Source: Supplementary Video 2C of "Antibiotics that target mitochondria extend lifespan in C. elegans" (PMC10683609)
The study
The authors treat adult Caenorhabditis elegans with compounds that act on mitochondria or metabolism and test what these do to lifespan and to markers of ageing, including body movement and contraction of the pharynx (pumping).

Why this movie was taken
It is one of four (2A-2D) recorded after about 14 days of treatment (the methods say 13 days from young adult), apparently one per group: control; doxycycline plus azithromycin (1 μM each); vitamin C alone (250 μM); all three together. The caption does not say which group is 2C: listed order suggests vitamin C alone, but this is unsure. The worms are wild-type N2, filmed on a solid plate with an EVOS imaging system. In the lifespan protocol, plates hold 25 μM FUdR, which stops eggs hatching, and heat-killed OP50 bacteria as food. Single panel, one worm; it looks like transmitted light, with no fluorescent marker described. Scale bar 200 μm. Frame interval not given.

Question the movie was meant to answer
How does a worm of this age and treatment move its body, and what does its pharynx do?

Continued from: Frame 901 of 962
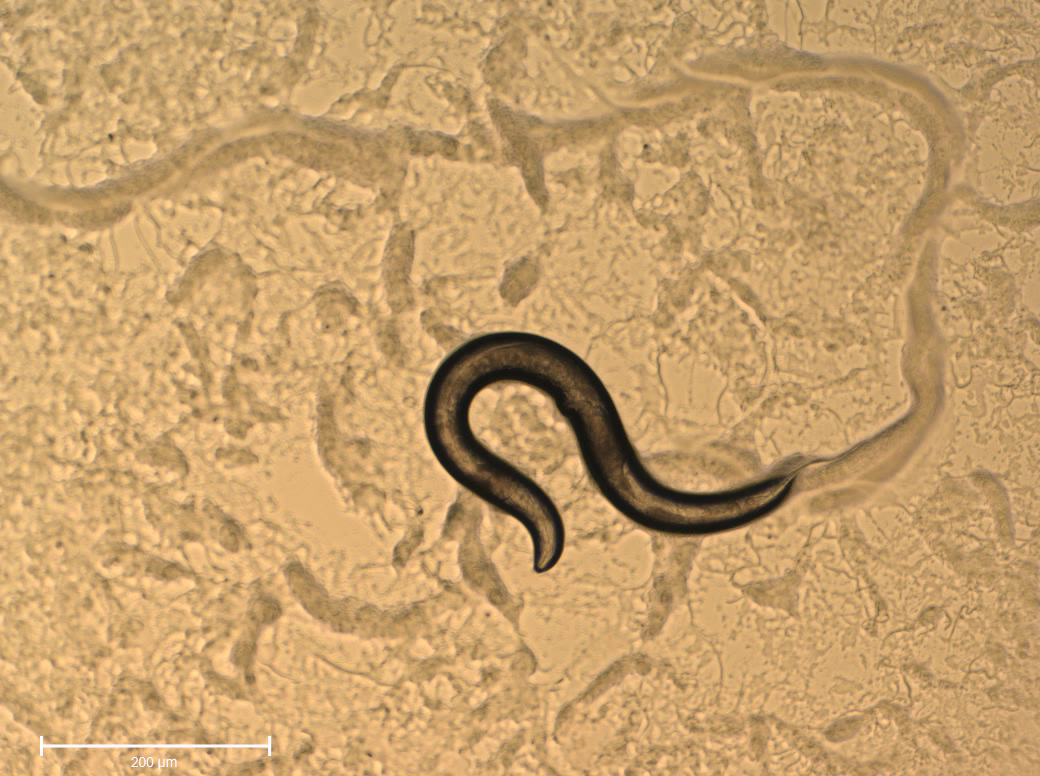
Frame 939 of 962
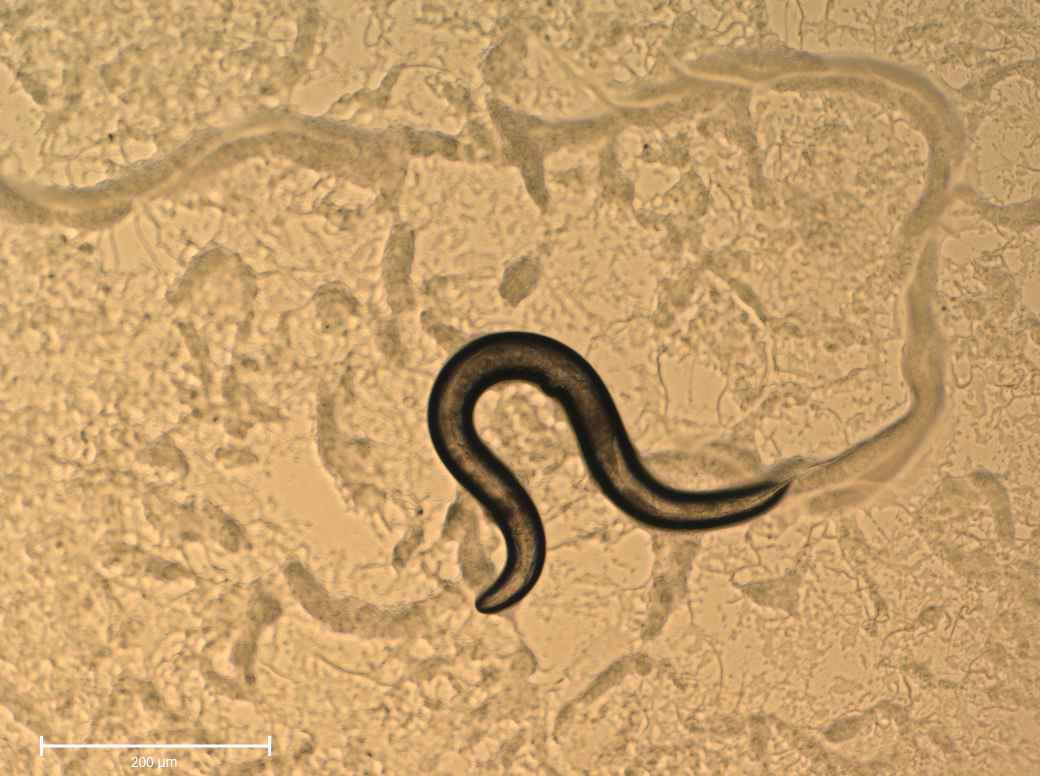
The worm crawls forward past its own trunk while a dorsal bend becomes established in its neck, the best evidence yet for a new forward wave. In the first half, the probable vulva advances headward by about 15 µm, and the tail follows. The head slides ahead while the dorsal bend shifts much less on the agar, and the bend's border moves from about 100 to 140 µm behind the nose: relative to the body, it is passing tailward. Dorsal muscle in the neck is probably shortening after that at the head, as expected if stretch feedback relays the bend.

The trunk then almost stops. The head tip partly straightens, then flicks dorsally before slowing, which suggests head bending superimposed on the wave, as in earlier pauses. This neck bend has deepened through thrust, though it has not reached the trunk. With no reversal visible after contact, the worm has steered clear while keeping forward drive, if intermittently. The grinder jerks backward every five or six frames, the same quick rhythm as before the self-contact, so pumping continues.

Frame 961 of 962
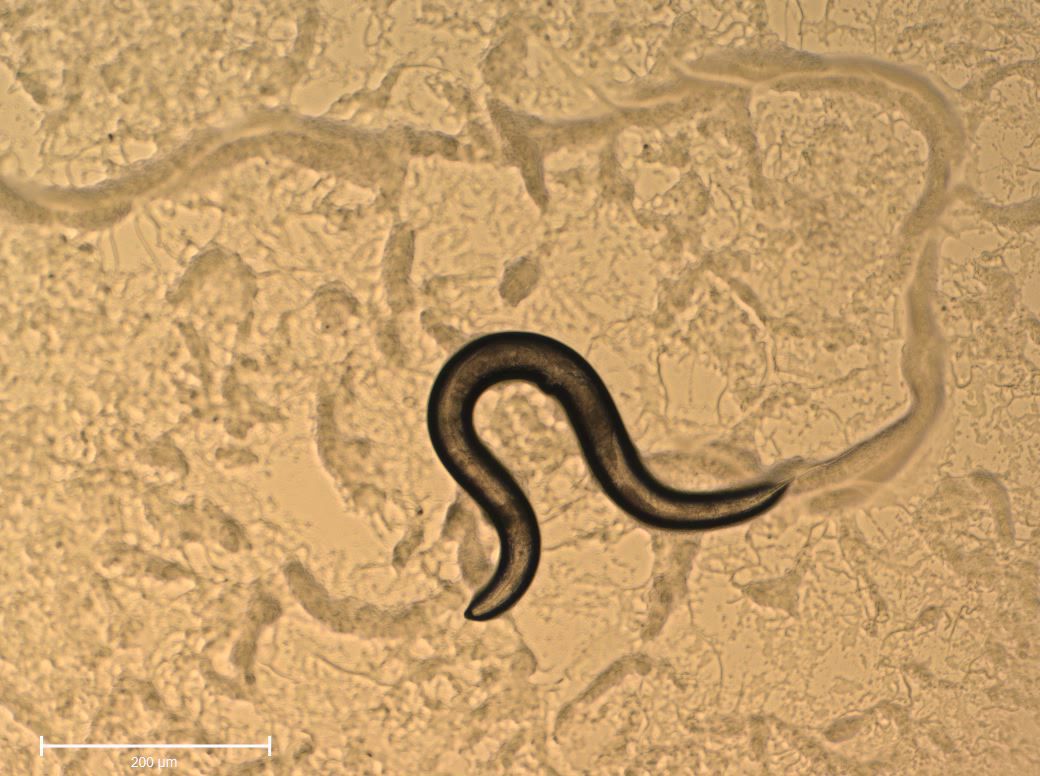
The worm ends the recording in another pause, with only its head and neck moving. The head first partly uncurls from its dorsal bend, probably as dorsal tension eases, its tip reaching about 20 µm outward. It then nearly holds before curling dorsally again, by a similar distance and mostly late in the interval. The probable vulva, tail and ventral arch scarcely move, so trunk muscle gives no clear thrust.

The dorsal neck bend keeps almost its full strength and creeps only about 10 µm further tailward. My case for a new forward wave therefore remains unproven, and a separate head oscillation explains most of this interval better.

Across the movie, coordinated forward crawling, two clear reversals and quick restarts show that this aged worm's trunk muscle and motor circuits still work. Intermittent drive fits better than steady weakness, though age-related decline cannot be excluded. The grinder jerks to the last frames, as it did in nearly every stretch where the head was in clear view, so the pharynx was pumping in forward crawling, reversals and pauses alike. One worm cannot show a treatment effect.

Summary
Body-wall muscle propels the worm when dorsal and ventral contractions alternate and travel along the body. Tailward travel gives forward crawling and headward travel gives backing, while head circuits can bend the head separately. Early on (frames 1–35) mainly the head and neck swung. The worm then crawled forward into a ventral hook (35–121), stalled, and reversed from about frame 145 to 210, covering roughly 90 µm. After a pause with a small forward-and-back shift of the trunk it resumed forward crawling (from about 280), then made ever smaller advances mixed with head bending (317–631). A second, abrupt reversal began at about frame 667, also backed up nearly 90 µm, and stopped by about 735. Forward thrust restarted by 789, and by 885 the head had touched the trunk. The head then steered dorsally away as thrust returned (885–939), and kept bending while the trunk paused (939–961). The probable vulva ended roughly 130–140 µm from its start, less than a quarter of the roughly 650 µm body length. Meanwhile the pharynx pumped: a dark spot in the terminal bulb, probably the grinder, jerked backward and returned throughout most of the movie. Frame interval is unknown, so speeds and pumps per minute cannot be given.

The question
The movie answers both parts for this one worm. Body movement: it bends its head repeatedly, crawls forward in short bursts (35–121, 280–371, 747–813, 893–921), reverses twice (about 145–210 and 667–735) and often holds its trunk nearly still (489–535, 581–667, 939–961). Trunk muscle and its motor circuits therefore still work, but thrust is intermittent and net progress small. Pharynx: the grinder spot, about 75–95 µm behind the nose and just ahead of the intestine, jerks backward by 2–3 µm and returns while tissue behind it stays still. Contraction of pharyngeal muscle is known to rotate the grinder (PMC7239488), so each jerk probably marks one pump. About 46 jerks fall between frames 441 and 727, typically 4–10 frames apart; only every second frame was examined, so this is a minimum. Pumping could not be followed at the very start, during some fast head swings, or while the head was tilted or touching the trunk (about 789–893). Whether movement or pumping reflects age, treatment or ordinary dwelling on food cannot be decided: one worm, of uncertain group, shows no treatment effect.

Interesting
First, pumping keeps a similar pace in forward crawling, both reversals and pauses, although thrust from the trunk comes and goes. Feeding muscle therefore seems steadier than locomotion in this aged worm, which argues against a general failure of muscle energy supply. Confidence is high that the spot jerks, moderate that pump rate is unchanged. Filming with a known frame rate, in many worms per group, would test it.

Second, the head often bends while the trunk is nearly still. From about 431 to 661 a dorsal bend passed from the head to about 155 µm behind the nose, then weakened and was cut off by the second reversal. Partly separate head circuits, a dwelling state or weaker relay with age could explain why it gave so little thrust. Curvature tracking with calcium imaging of B-type motor neurons, in young and old worms, could separate these.

Third, after its head touched its own trunk (by 885), the worm steered away and restarted forward without a full reversal, although it had reversed earlier without visible contact. Touch responses may be graded or reduced, or self-contact may be a weak stimulus. Confidence is low from one event. The worm's short length, by contrast, is probably nothing particular to it: the worm in Movie 2A measures about the same by the same scale bar, so shared culture conditions or calibration are likelier causes.

